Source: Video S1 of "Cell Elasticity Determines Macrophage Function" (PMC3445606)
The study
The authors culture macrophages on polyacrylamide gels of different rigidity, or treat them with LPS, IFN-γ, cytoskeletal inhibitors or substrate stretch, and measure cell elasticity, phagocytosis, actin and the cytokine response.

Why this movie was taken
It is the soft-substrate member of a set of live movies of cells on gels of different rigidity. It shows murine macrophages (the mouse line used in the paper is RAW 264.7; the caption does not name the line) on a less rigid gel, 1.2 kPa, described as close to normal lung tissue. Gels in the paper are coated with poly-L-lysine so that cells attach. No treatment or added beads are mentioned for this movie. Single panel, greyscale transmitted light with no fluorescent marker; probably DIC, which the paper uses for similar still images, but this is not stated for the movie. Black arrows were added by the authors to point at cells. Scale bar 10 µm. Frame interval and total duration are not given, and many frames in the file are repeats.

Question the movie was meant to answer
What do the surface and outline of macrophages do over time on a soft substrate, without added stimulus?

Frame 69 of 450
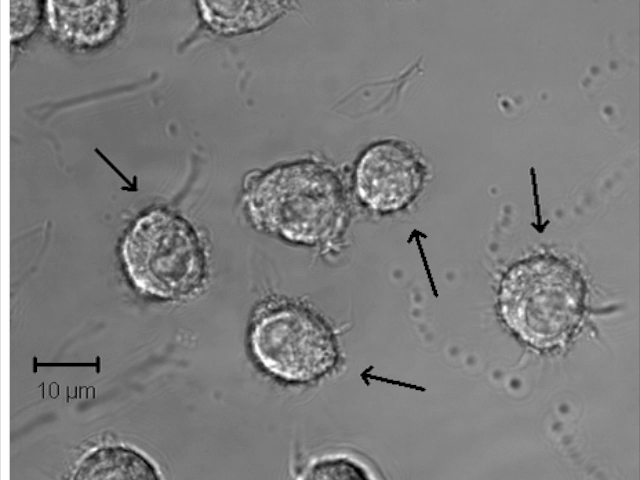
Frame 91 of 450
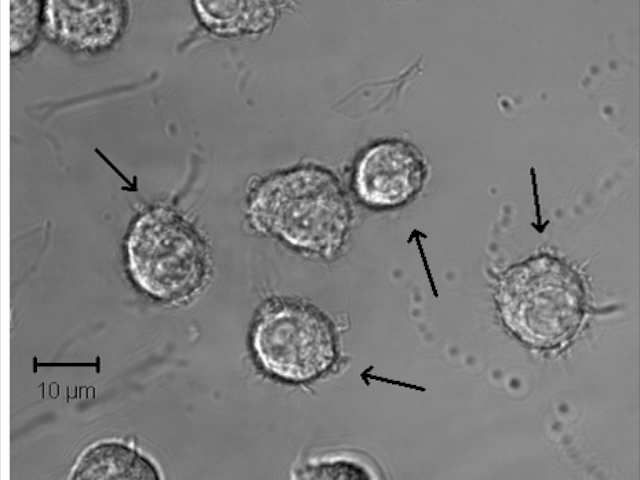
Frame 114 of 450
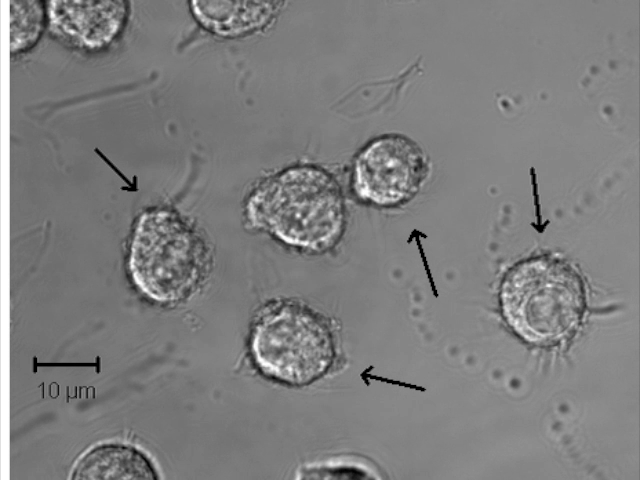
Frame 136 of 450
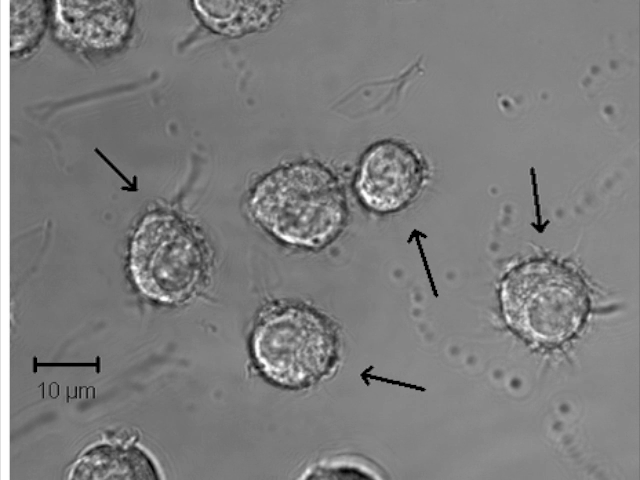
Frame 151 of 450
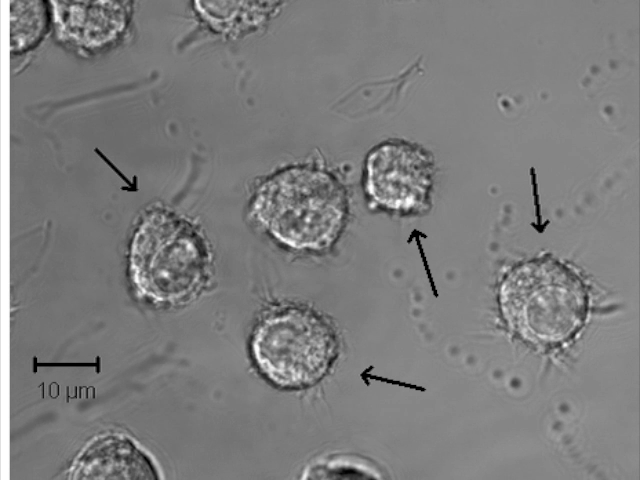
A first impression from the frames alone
Recurring spike-to-paddle-or-veil-to-collapse sequence in different cells. Seen: the lower arrowed cell's spike (51-77) becomes a small outlined paddle (90-102) and is then absorbed. The larger central cell's fingers (69-77) become a blunt lobe (91). Its straight lower process (267) becomes a splayed, lobed fold (281) and then a fringe (290). The lower cell's stubby process (421-434) becomes a curved veil (447). Established: filopodia can seed or merge into Arp2/3-driven veils. Inference: there may be a preferred order of actin architectures, bundle then branched sheet then contraction, that fails each time at adhesion. The notes treat these events one by one. The order is not universal, because a hooked fold also turns into spikes at 241-267.

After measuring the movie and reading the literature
Immune cell spikes flatten, but without fixed order
On a soft gel, a few thin spikes on mouse macrophages open into small paddles or folds and are taken back, but folds also turn into spikes, so the movie does not show a preferred order.

The first reader proposed that on a soft gel a macrophage spike becomes a paddle or veil and then collapses, in a preferred order of actin structures that fails at adhesion. Actin, adhesion and depth cannot be tested in this movie. The order can, and the count did not support it: 10 forward and 4 reverse among 14 scorable protrusions of 42 (p = 0.18), or 5 against 4 without those I recognised or had partly seen.

The movie holds 120 distinct images. When all of them around each example are viewed, 2 of the 4 examples stand up. On the lower arrowed cell a straight spike parts into two edges, becomes a loop-like paddle, rounds into a lobe and is absorbed between frames 38 and 120. On the larger central cell a straight process becomes two-edged, splits into a lobed fold, then a fringe, and is gone by 300.

The other two do not. At the lower margin of the central cell, lobe and fingers exist side by side, and that site had earlier gone from thick fold to fringe. At the end of the movie the 'veil' is a new curved process growing where a thick one had shortened; no collapse is filmed. A lobe giving way to spikes at one site (341-401) is a clear reversal.

Some measurements lean the other way. The 10:4 count favours the proposed order, and one of four automatic settings did too (35 against 20, p = 0.007). The other three did not, and that measure failed to see the known widening. A modest bias therefore remains possible.

The best reading is the usual traffic between filopodia and small ruffles. For the first example, a bending filament, or a ribbon turning from edge-on to face-on, is a serious rival: the widening begins as an edge leaving the shaft, and contrast drops. The two stiff-gel movies were sampled and not counted, so no difference between gels is claimed.

In the passages searched, the source paper says only that extensions are spontaneous and dynamic. Figures 1, 2, 3 and 5 contain stills or bulk data and no protrusion time course. Nearest known work describes a continuity between filopodia, ruffles and tent-pole ruffles in macrophages; others describe the filled-in-spike model and both orders of filopodium and lamellipodium in macrophages. What is left is two attractive examples of known behaviour on soft gel.

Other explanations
(a) A true preferred spike-to-sheet-to-collapse order (about 10%). For: events 1 and 3, the 10:4 lean, one automatic setting at p = 0.007. Against: event 2 site ran the other way first, event 4 re-extends, lobe to spikes at 341-401, p = 0.18 overall and 5:4 without recognised cases.
(b) Paddles are the same spike bending, looping or twisting, or a ribbon seen edge-on turning face-on (about 15% as the general cause; perhaps 40% for event 1, where the widening starts as an edge parting from the shaft and contrast falls). For: frames 64-90 in a check, published filopodial twisting and coiling (abstract only). Against: the closed rounded lobe at 102-109 and the splitting at 275-284 look more like folded membrane. One focal plane cannot decide.
(c) Focus, drift or compression artefact (about 5%). For: transmitted light, one plane, faint edges. Against: neighbouring structures stay sharp and the background window is stable.

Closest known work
Nearest: PMC8375126 (opened, passages): lattice light-sheet analysis of macrophages; filopodia (tent poles) embedded in ruffles, and a continuity between tent-pole ruffling, wave ruffling and filopodia. Same: spikes and sheets as one system. Differs: 3D fluorescence, LPS/CSF-1, no gel. Left as new: only two well-resolved events in transmitted light on a 1.2 kPa poly-L-lysine gel without stimulus.
PMC8355319 (opened, passages): 3D macrophage ruffles; describes the model of filopodial spikes with membrane filling in, but says about 88% of macropinosomes formed by ruffle collisions; with a PI3K inhibitor, spherical forms collapsed back. Differs: macropinosome outcome.
PMC3791455 (opened, passages): DIC of macrophages; filopodium contact then lamellipodium, and lamellipodium retraction leaving filopodia-like contacts, so both orders. Differs: bound bacteria, glass.
PMC4167701 (opened, passages): fibroblasts incl. soft gels; lamellipodia overrun filopodia. Differs: cell type, fibronectin.
PMC8042924 (opened, passages): Rac1 activation converts a filopodial surface to sheet ruffles. Differs: optogenetic, RPE1 cells in the passage shown.
PMC2639383 (opened, one passage): Arp2/3 in filopodia, possible role in mode switching. Differs: fibroblasts.
PMC8960877 (not opened, abstract only): filopodia twist and buckle; supports the bending rival.

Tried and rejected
Gradient segmentation with length and width tracking: failed its positive control because halo inflates width; its one significant setting (35 v 20, p = 0.007) is reported but not used. Column-height and transverse threshold width: unstable for the faint paddle, several frames returned no edge, so I give contrast only and no width in micrometres. Checks failed on errors; a check gave no output. Blind scoring was by one reader who had already seen some events, without repeat scoring. The original tent-pole ruffling paper (Condon 2018) was not found by search and is known here only through papers citing it.

